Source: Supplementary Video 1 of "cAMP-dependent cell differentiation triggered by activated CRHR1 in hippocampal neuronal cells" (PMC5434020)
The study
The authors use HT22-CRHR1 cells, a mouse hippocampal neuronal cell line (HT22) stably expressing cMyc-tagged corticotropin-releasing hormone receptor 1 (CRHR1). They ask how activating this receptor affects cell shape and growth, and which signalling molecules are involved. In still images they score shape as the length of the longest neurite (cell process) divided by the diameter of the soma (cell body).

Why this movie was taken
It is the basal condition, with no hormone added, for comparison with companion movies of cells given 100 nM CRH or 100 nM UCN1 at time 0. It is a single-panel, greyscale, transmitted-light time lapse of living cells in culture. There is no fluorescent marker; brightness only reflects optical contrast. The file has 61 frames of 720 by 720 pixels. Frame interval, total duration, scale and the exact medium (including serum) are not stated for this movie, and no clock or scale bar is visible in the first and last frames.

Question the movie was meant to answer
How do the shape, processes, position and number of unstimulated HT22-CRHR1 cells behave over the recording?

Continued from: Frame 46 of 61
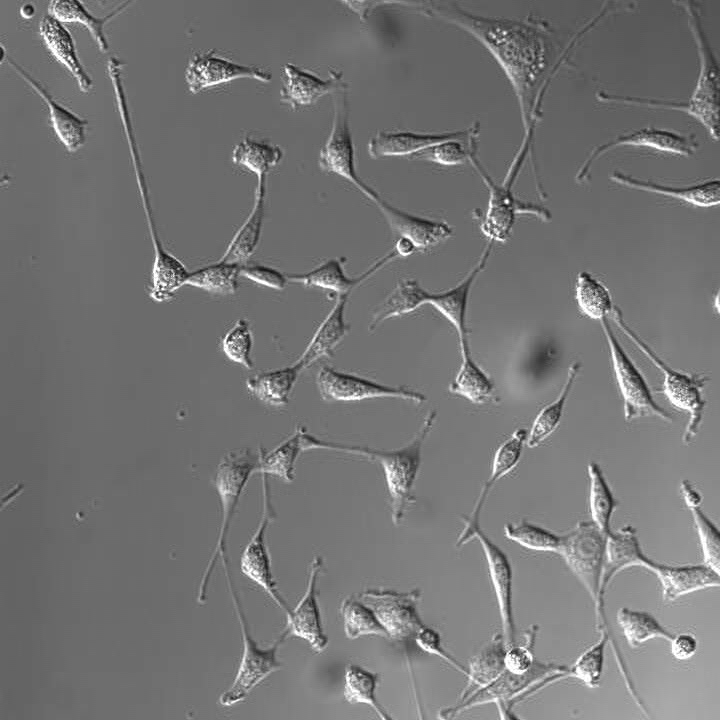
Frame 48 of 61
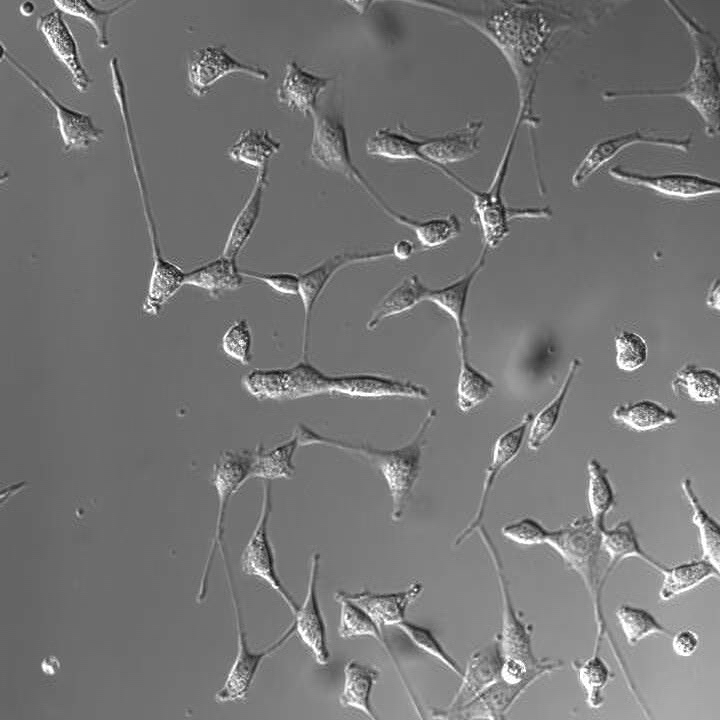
A tethered cell that loses its outer anchorage is probably reeled in by its neighbours. In the right-hand trio, the upper cell leaves its place within one frame and a smooth sphere lies beside the two lower cells, now separate and compact. Stored tension in the processes probably pulled it in before the links failed; mitotic rounding could have loosened its grip. By now the sphere is dented rather than clearly cleaved, and the former spindle is elongating again.

In the upper right, a long strand beside the large flat cell is lost over much of its length, yet the blunt-ended process persists almost unchanged, still consistent with microtubule support. The arched cell below shifts its soma into its own tail, reversing its polarity. Below the central chain, a soma moves down onto two cells, joining them and drawing out a thin tether. In the lower group, a cell loses its side processes and rounds, with no second body visible.

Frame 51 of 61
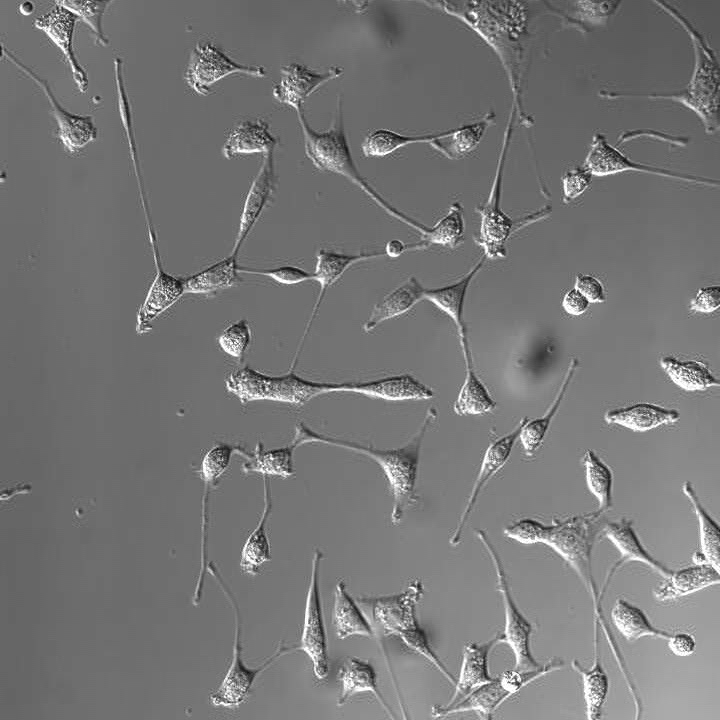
The sphere in the right-hand trio was mitotic: within one frame it cleaves into two daughters about two cell diameters from where it lay, and one then grows a pointed edge as respreading begins. Mitotic rounding therefore now looks the likelier reason its upper cell lost anchorage at frame 48, with tension perhaps only shifting it. Its displacement while dividing again shows how weakly mitotic cells hold on.

In the upper right, the straight spindle cell crawls onto its arched neighbour, drawing out a long tail behind its soma. The neighbour's soma compacts on the far side, yet the arched process remains on the substrate. In the central group, one of the upper pair loses its link to the cell below, while a bridge lengthens between the pair.

The crowded lower mass opens into separate cells around bare substrate. Overlap explains much of it, but its bright sphere remains single, making ordinary mitosis less likely.

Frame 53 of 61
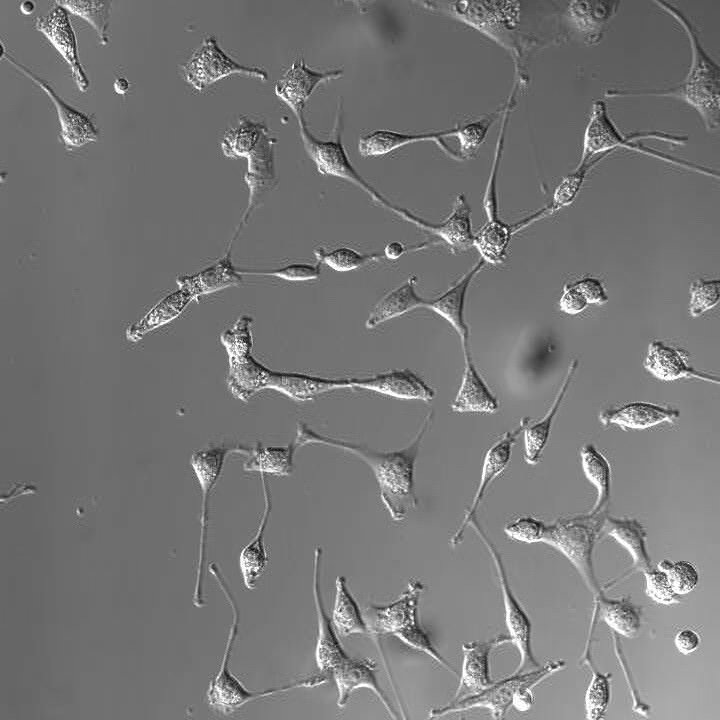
Loss of anchorage and new contact reshape cells within single frames. In the left chain, the long straight process disappears while its owner becomes a short spindle aimed away from it; a small sphere appears near the old tip, probably a severed distal piece that beaded up, so some length may be lost by breakage as well as retraction. The central cell loses its downward tether at the same step and becomes spindle-shaped.

Links also form quickly: an upper-right cell stretches from its neighbour to the central round cell's process, bridging a gap. In the lower-left group, the spindle cell's soma moves against its compact neighbour, leaving a tail.

In the lower-right group, two elongated cells round together beside the small bead; no cleavage is visible, and one soon looks ruffled, so mitosis and contraction both remain possible. Nearby, a cell withdraws from the persistent smooth sphere, which stays single. The recent daughters still touch and are only slowly respreading.

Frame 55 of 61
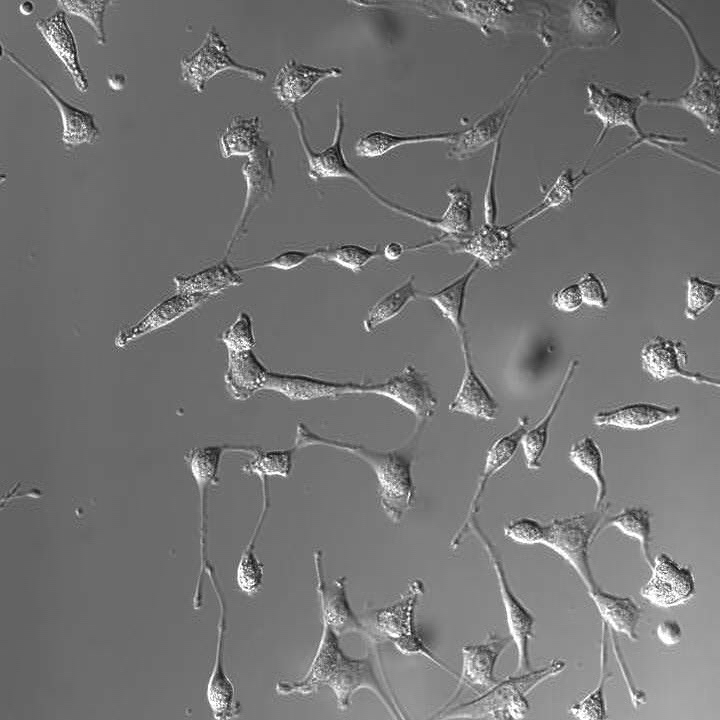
Several rounded cells are regaining adhesion. The round cell at the hub of the central group flattens into one ruffled body, with no sister visible. In the lower group, the long-lived bright sphere gives way to a flatter, textured body, probably a respreading cell, which weakens death as its explanation. The two rounded lower-right cells press together into one lobed, ruffled mass, whose outline does not show whether either has cleaved. The nearby smooth sphere shifts and lifts out of focus, so it is only loosely held.

Contacts also steer cells. In the upper right, the straight spindle cell meets its large neighbour's process and moves toward it, trailing tethers. The cell ending the central row touches the process below and broadens. In the lower-left group, a cell first meets a neighbour's tail, then loses its sideways process within one frame and becomes a spindle, while its former partner spreads. The recent daughters are becoming angular but still touch, so respreading is not always quick.

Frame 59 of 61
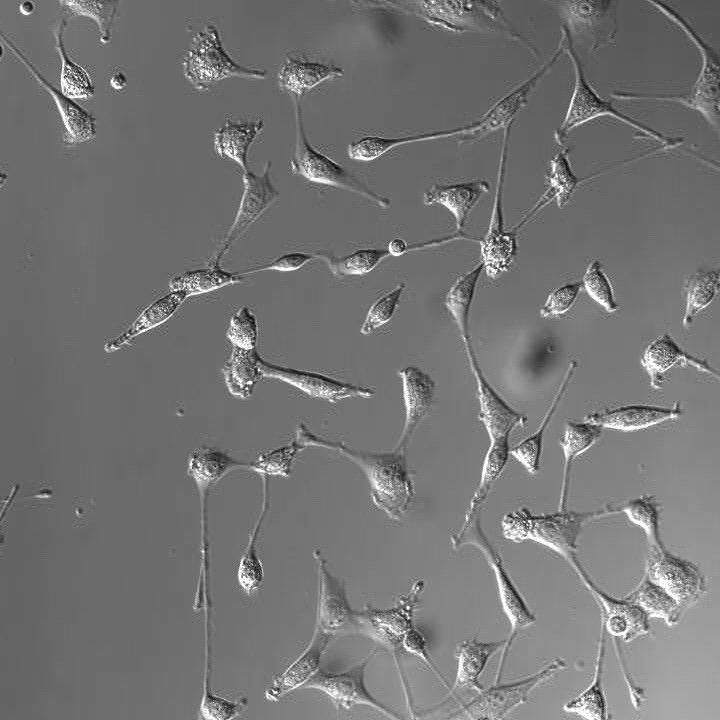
Rounded cells are re-adhering and spreading into contact with each other, and one of them has probably divided. In the lower-right group, the lobed mass resolves within one frame into three bodies with straight borders between them, where two cells had rounded and no other was seen to join. One division is the simplest explanation, though the cleavage itself was not visible. The bodies then flatten, overlap so that only two outlines remain, and meet their neighbour, closing a ring around bare substrate.

The nearby smooth sphere was loosely attached rather than lost: it comes down on the cell whose process had held it and stays there, perhaps drawn back by an unseen fibre. The recent daughters complete their slow respreading as spindles.

Crawling again lengthens tethers. Below the central chain, the triangular soma moves down onto a spindle cell, still tethered above, while the cell above loses its side link. Nearby, a tailed cell protrudes forward and reaches another spindle, its rear still anchored.

In the upper left, a long process releases its target but shortens only partly, perhaps held by microtubules or adhesion; its owner later loses its side process and becomes bipolar.

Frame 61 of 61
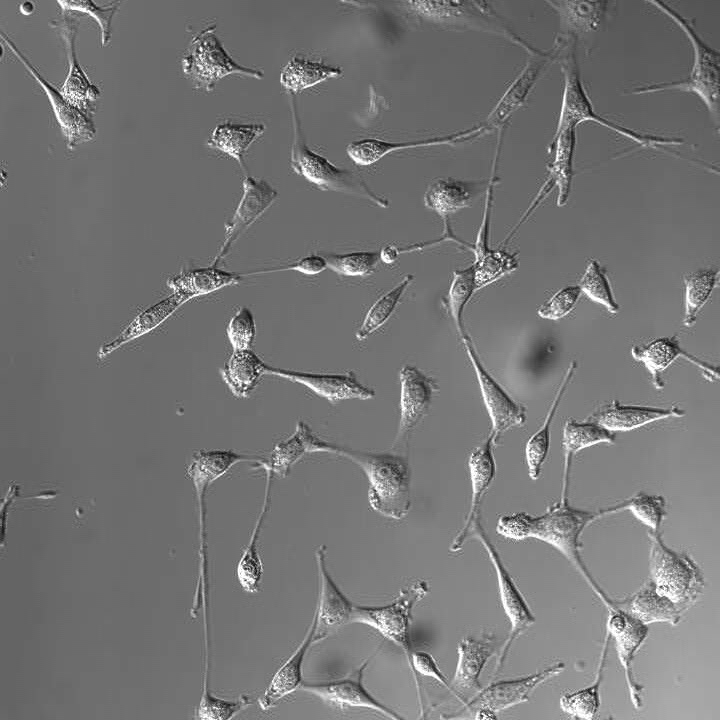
The unstimulated cells end the recording still remodelling, with no clear cleavage in this interval. Below the central chain, the short tailed cell releases its triangular neighbour and its soma moves away while the old tip stays fixed, so its tail lengthens by crawling. In the chain above, a small soma advances onto its neighbour and draws out the link behind it. The isolated spindle extends at both ends without a tether, so its lengthening probably reflects actin-driven protrusion.

Adhesion shifts both ways. The hub cell flattens again, while the triangular cell above it rounds up, with no sister visible. In the lower group, a small sphere elongates and slides along a process, so it was probably a viable, loosely attached cell. In the lower right, a soma shifts into its thin process.

Long processes therefore recur without added hormone but are often transient, shaped by traction, adhesion and, earlier, division. Hormone-treated cells must exceed this turnover, not a static baseline.

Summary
Unstimulated HT22-CRHR1 cells set their shape through competition between adhesion, protrusion and contractility, which the cell cycle periodically resets. At frame 1 they are sparse, mostly compact cells in small chains. From frames 1 to 28, at least fifteen cells round up, cleave and respread, and at least one loses a long trailing process before dividing. Mitotic cells hold on so weakly that some shift or float as they divide. Other cells crawl away from fixed tips or neighbours, drawing out tails and tethers.

From about frame 31, rearrangement dominates. Links break, released cells recoil or reel in their processes, and new contacts form, often within one frame. Some somata move into their own processes, so a leading process becomes a tail. One more clear cleavage follows at frame 49, and one probable division by frame 56; several other cells round and respread with no visible sister. In other cells, partial loss of adhesion alone can trigger actomyosin-dependent rounding outside mitosis [PMC10165398], which fits those. By frame 61 the population is denser and linked in loose networks. Actomyosin traction and microtubule support probably underlie these changes, but neither was labelled.

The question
Without added hormone, the cells do not stay static: they migrate, divide, and repeatedly gain and lose processes. By eye, the visible count rises from roughly thirty to about fifty. The area with cell texture nearly doubles, from about 16% to 31% of the field, with most of the rise before about frame 36. Divisions contribute (in the intervals ending at frames 9, 14, 18, 22, 25, 28 and 51), though cells also cross the field edge and resettle. Long processes look commoner in frames 38, 48 and 61 than in frame 1, but many are tails or tethers and many cells stay compact.

The movie answers the question clearly for qualitative behaviour and partly for number and elongation, which need tracking. It cannot give rates without a time scale, show differentiation, or test CRHR1's role without matched receptor-free and hormone-treated cells. The parental HT22 line lacks CRHR1 [PMC11446442], so it would be a fitting control.

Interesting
First, clear cleavages concentrate before frame 29. Crowding, medium depletion or loss of initial synchrony could slow cycling. I am fairly confident of the drop in visible cleavages but not of its cause, because crowding also hides divisions. Tracking a nuclear marker with FUCCI, with and without medium renewal and at different densities, would test this.

Second, released processes have different fates: one upper-right process shortens only partly at frame 46 and remains at frame 61, while a lower-group process is reeled in within one frame. Stable microtubules or residual adhesion could distinguish them. I am confident of the difference, not the cause. Laser severing with tubulin and adhesion reporters, plus low-dose nocodazole or blebbistatin, would test it. Somata also shift into existing processes (frames 35, 48 and 61, and only briefly at 43), which may resemble the nucleus-led movement of migrating neurons; imaging the nucleus, centrosome and myosin would show whether they are pulled or pushed.

Third, some large flat cells appear to hold two nuclei. One in the upper-right cluster keeps its pair through large shape changes, from before frame 18 to the fifties. In another, two bodies merge in outline at frames 32–33, do not separate again, and seem to show two nuclei by frame 46. Failed cytokinesis could explain the first and fusion the second, but lasting overlap is not excluded. Confidence is moderate for the first, low for the second. Mixing cells that carry two different cytoplasmic dyes, with a membrane and nuclear label, would separate these.

